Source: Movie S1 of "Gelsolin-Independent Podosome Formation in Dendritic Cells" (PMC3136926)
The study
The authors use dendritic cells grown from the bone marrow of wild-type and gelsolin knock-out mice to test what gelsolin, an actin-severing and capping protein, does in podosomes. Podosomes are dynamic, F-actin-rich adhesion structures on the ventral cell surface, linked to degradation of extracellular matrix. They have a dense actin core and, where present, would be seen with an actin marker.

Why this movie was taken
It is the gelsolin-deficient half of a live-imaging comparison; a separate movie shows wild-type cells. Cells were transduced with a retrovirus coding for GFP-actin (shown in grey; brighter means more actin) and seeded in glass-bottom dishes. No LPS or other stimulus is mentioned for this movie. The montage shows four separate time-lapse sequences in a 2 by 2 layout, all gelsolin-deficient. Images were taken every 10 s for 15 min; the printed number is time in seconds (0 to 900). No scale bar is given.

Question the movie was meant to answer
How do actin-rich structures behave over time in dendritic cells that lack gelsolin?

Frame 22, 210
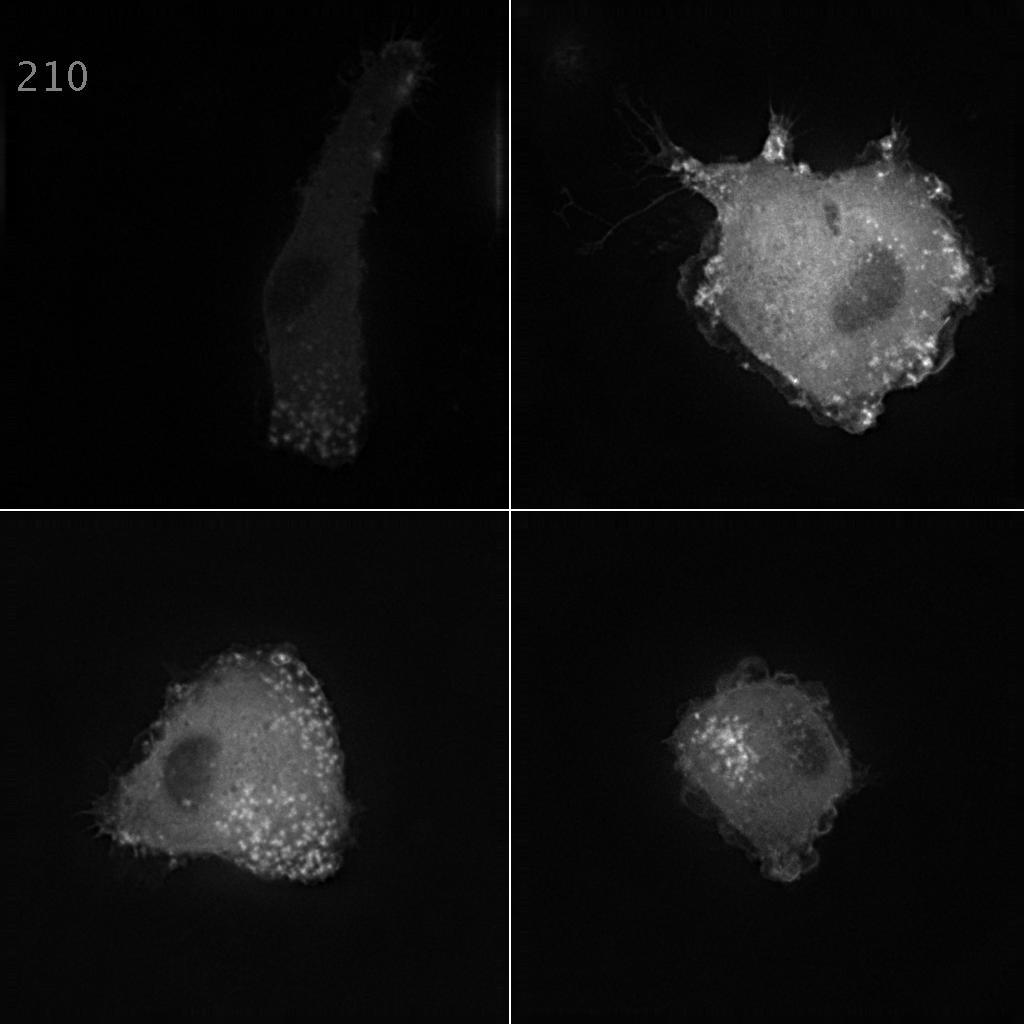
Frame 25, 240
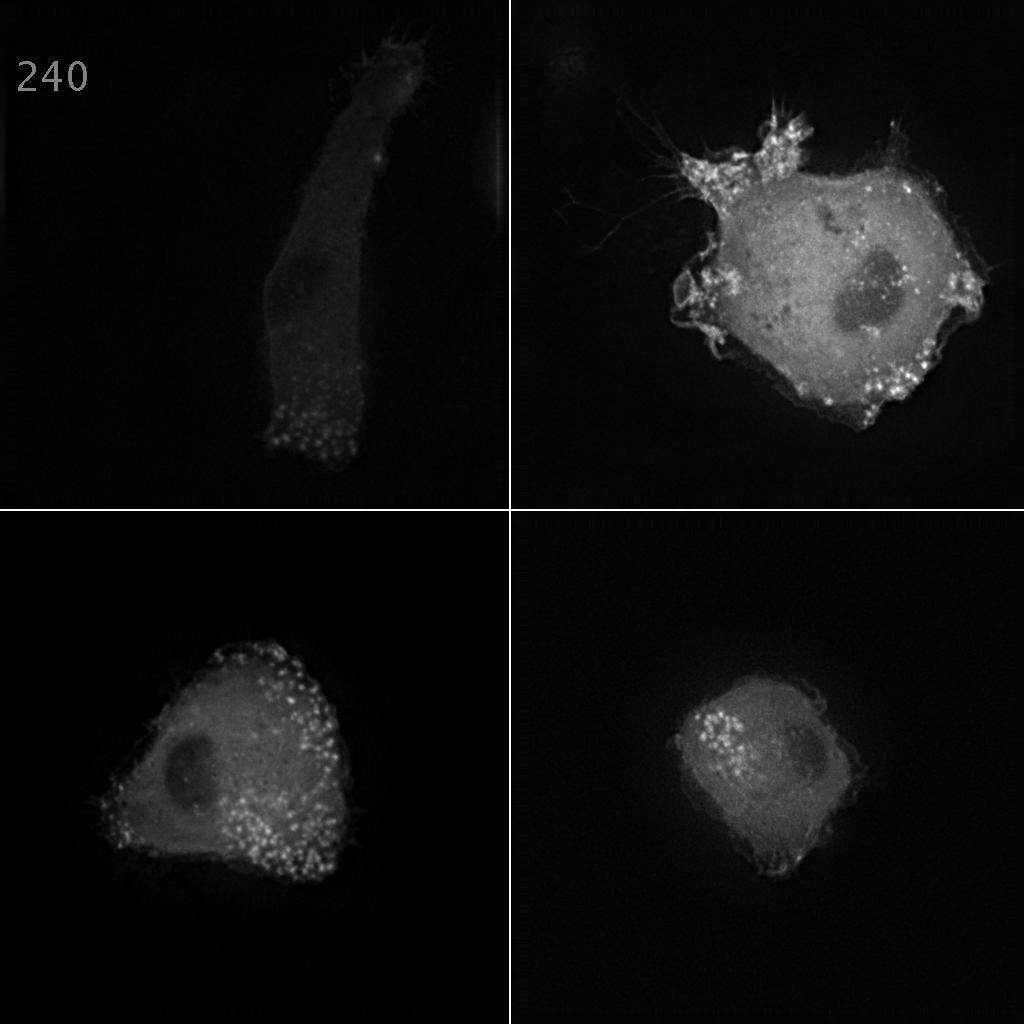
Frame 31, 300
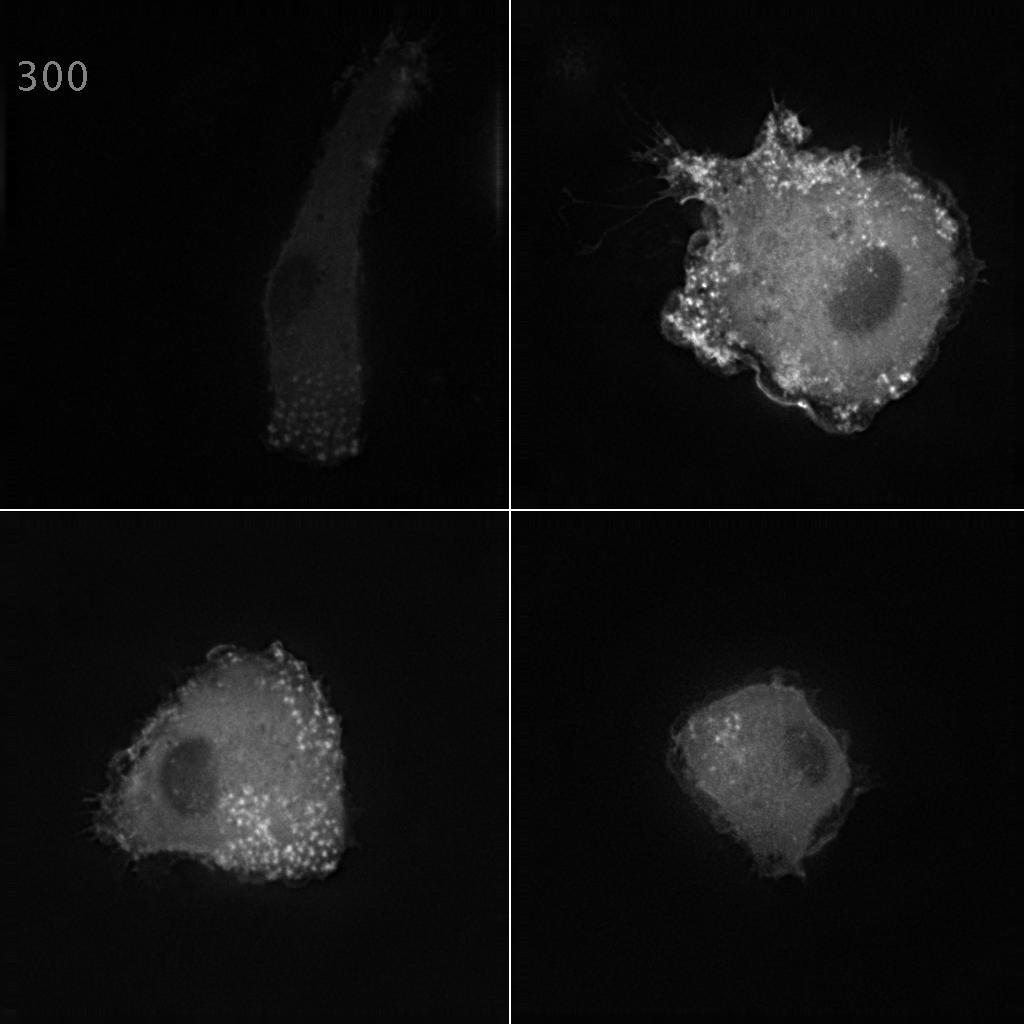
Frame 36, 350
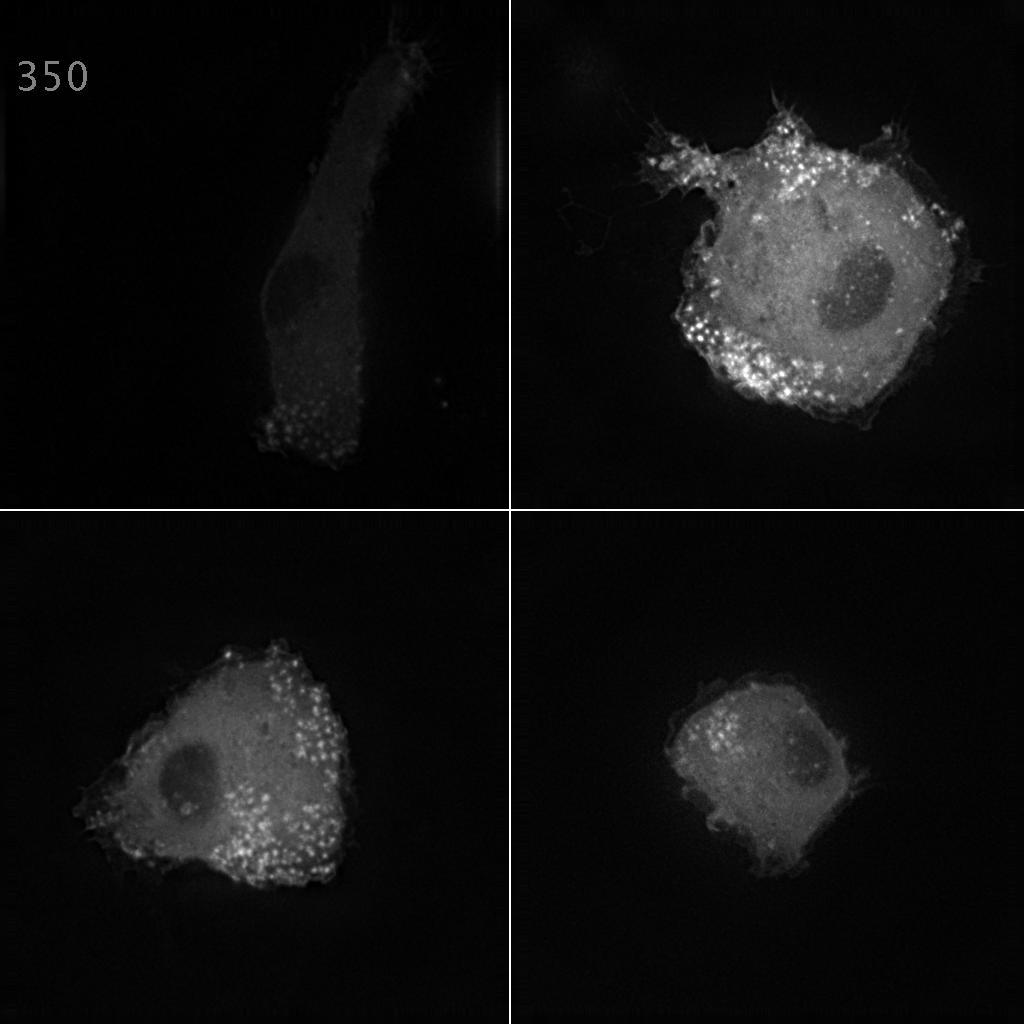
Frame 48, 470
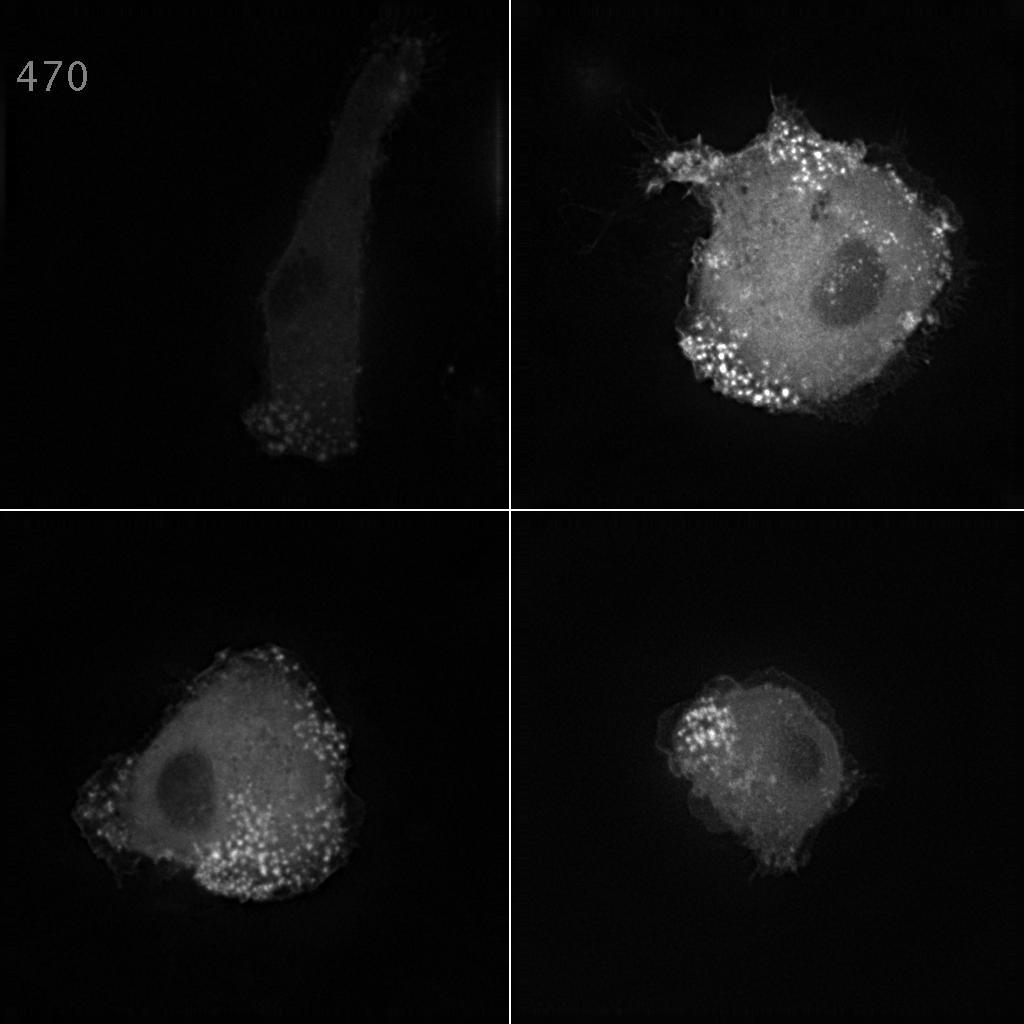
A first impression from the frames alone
The cluster loses most of its core actin at once, waits about two minutes, then rebuilds in nearly the same place. Seen: many cores dim together between about 240 and 270 s, a weak remnant stays until about 400 s, and a bright group is back by 470 s. The cell body stays sharp, and diffuse GFP-actin is high during the loss and falls during the rebuild, which argues against focus drift. Loss of many cores together differs from independent turnover of single cores and suggests a cell-wide signal that switches core nucleation off and on, such as a dip in WASP/Arp2/3 activity or a pulse of contractility. Inference: something keeps the place. My summary proposed a surviving integrin framework, but this cell barely moves, so a cell-internal cue such as the centrosome or microtubules explains the same-site return equally well.

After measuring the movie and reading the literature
Actin foot cluster fades, then recovers slightly displaced
In one of four filmed gelsolin-lacking dendritic cells, a cluster of actin-rich adhesion dots faded over three minutes, dropped sharply within about 30 seconds to about a fifth of its peak actin signal, and recovered over the next five minutes on the same side of the cell, without ever fully vanishing.

One cell carries this finding. In the small rounded gelsolin-null dendritic cell the podosome cluster is brightest at about 60 s, fades to about half by 150 s, holds, and then drops sharply between 240 and 270 s to about a fifth of its peak. The floor lasts about a minute; dim cores slowly brighten, the steep rebuild runs from 410 to 480 s, and the early peak is passed by 620 s. So more than half of the loss came before the reported interval, and the cluster never vanished: about 30 of 50 spots stayed detectable and 8 of 24 tracked cores lived from 300 to 400 s.

The sharp step is collective. From 230 s, 61% of bright cores lost more than 40% of their signal in 40 s, against 25% on average and at most 44% in baseline windows, and all bands fell together.

Focus was the obvious suspect. Blur strong enough to copy the loss would have cut the edge gradient by about a third and broadened spots to about 0.60; the edge stayed at 0.109 and width at 0.469. However, spots of matched brightness are somewhat broader at the trough, 0.469 against 0.404, so a small local lift of the ventral membrane may contribute. Cytosolic actin rose as the cores emptied and fell as they refilled, which fits real disassembly.

The return to the same place is not supported as memory. After correcting for cell movement, overlap reaches p=0.07 to 0.17 and is lower than in undisturbed periods, while the shift itself is ordinary. A lasting integrin array is known in mouse dendritic cells but is invisible here. Surviving dim cores and the known front-forming renewal of clusters suffice.

No wild-type cell (0 of 4) shows such a drop. A second knock-out cell has a partial collective fall without recovery at about 520 s, a third a slower dip. Every knock-out cell exceeds every wild-type cell in its largest collective loss, but that comparison was made afterwards on four chosen cells per genotype with different core densities, and a whole-cell measure overlaps. It is a lead only; the paper finds equal core lifetimes.

The text and all three figures do not report the event. Coupled, minute-scale podosome dynamics and regrowth from a few podosomes are published. What remains is one untreated whole-cluster drop and recovery. WASP, contractility, integrins and centrosome are all untested.

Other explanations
1. Cell-wide signal (WASP/Arp2/3 dip, RhoA or contractility pulse), 25%: for, 30-s whole-cluster step; against, gradual earlier decline, body area falling only about 5% and slowly, no reporter. The needed test (myosin, RhoA or WASP marker) cannot be run here. 
2. Chance bunching of independent core turnover, 15%: for, high loss hazard already at 120 and 200 s, and 90-s survival 0.32 only just below the lowest control 0.375; against, the 230-s step exceeds all baseline windows and all 87 windows in each of the four wild-type clusters. 
3. Local lift or slight blur of the ventral membrane, about 10% as main cause: for, brightness-matched spots widen 16%, though crowding by bright neighbours may bias this index; against, a blur large enough to copy the loss predicts about 0.58-0.60, and edges stay sharp. Whole-cell focus drift <5%. 
4. Surviving integrin framework or centrosome: needs markers, untestable here. 
5. Gelsolin loss as cause: untestable with four chosen cells per genotype. 
The cause percentages for the best explanation and rivals 1-3 sum to about 100; the 75% for real disassembly is a separate judgement that allows mixtures.

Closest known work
Nearest: PMC5062568 (passages opened): human DC clusters; neighbours correlate, distant pairs do not; nocodazole causes global dissolution, and after washout clusters regrow from a few podosomes; clusters move by front formation and rear dissolution. Left as new: an untreated, minute-scale, whole-cluster drop and recovery, in one cell. 
PMC10202956 (passages opened): podosome oscillations of several minutes coupled by G-actin diffusion and myosin, about 3 um patterns lasting about 5 min. Same time scale and actin exchange; local waves rather than a whole-cluster step. 
PMC4179490 (passages opened): mouse DC, core life 196 s, persistent beta2-integrin array, about 17% of sites regain a core. Cluster outlasts cores; no spontaneous collapse in passages read. 
PMC3037472 (passages opened): podosomes form at the front and disassemble at the back of the cluster. 
PMC3609734 (passages opened): LPS-driven loss, reassembly after about 2 h; slower and stimulated.

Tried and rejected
Whole-cell focus drift (simulated blur). Bleaching (signal recovers above its first peak). Splice jump (neighbouring frames continuous). Same-site memory. Unusual edgeward jump (cell-frame displacement ordinary). Nuclear ratio in a check sampled outside the cell and was discarded; in a check nuclear edge gradient dips slightly (0.038 to 0.030) and nuclear area varies, inconclusive. KO lower-right value in a check used a faulty crop and cytosol estimate; replaced by cluster boxes. A statement in my first draft about how many of 34 tracks would be expected to be short-lived had no calculation behind it and is removed. Searches found no direct match.

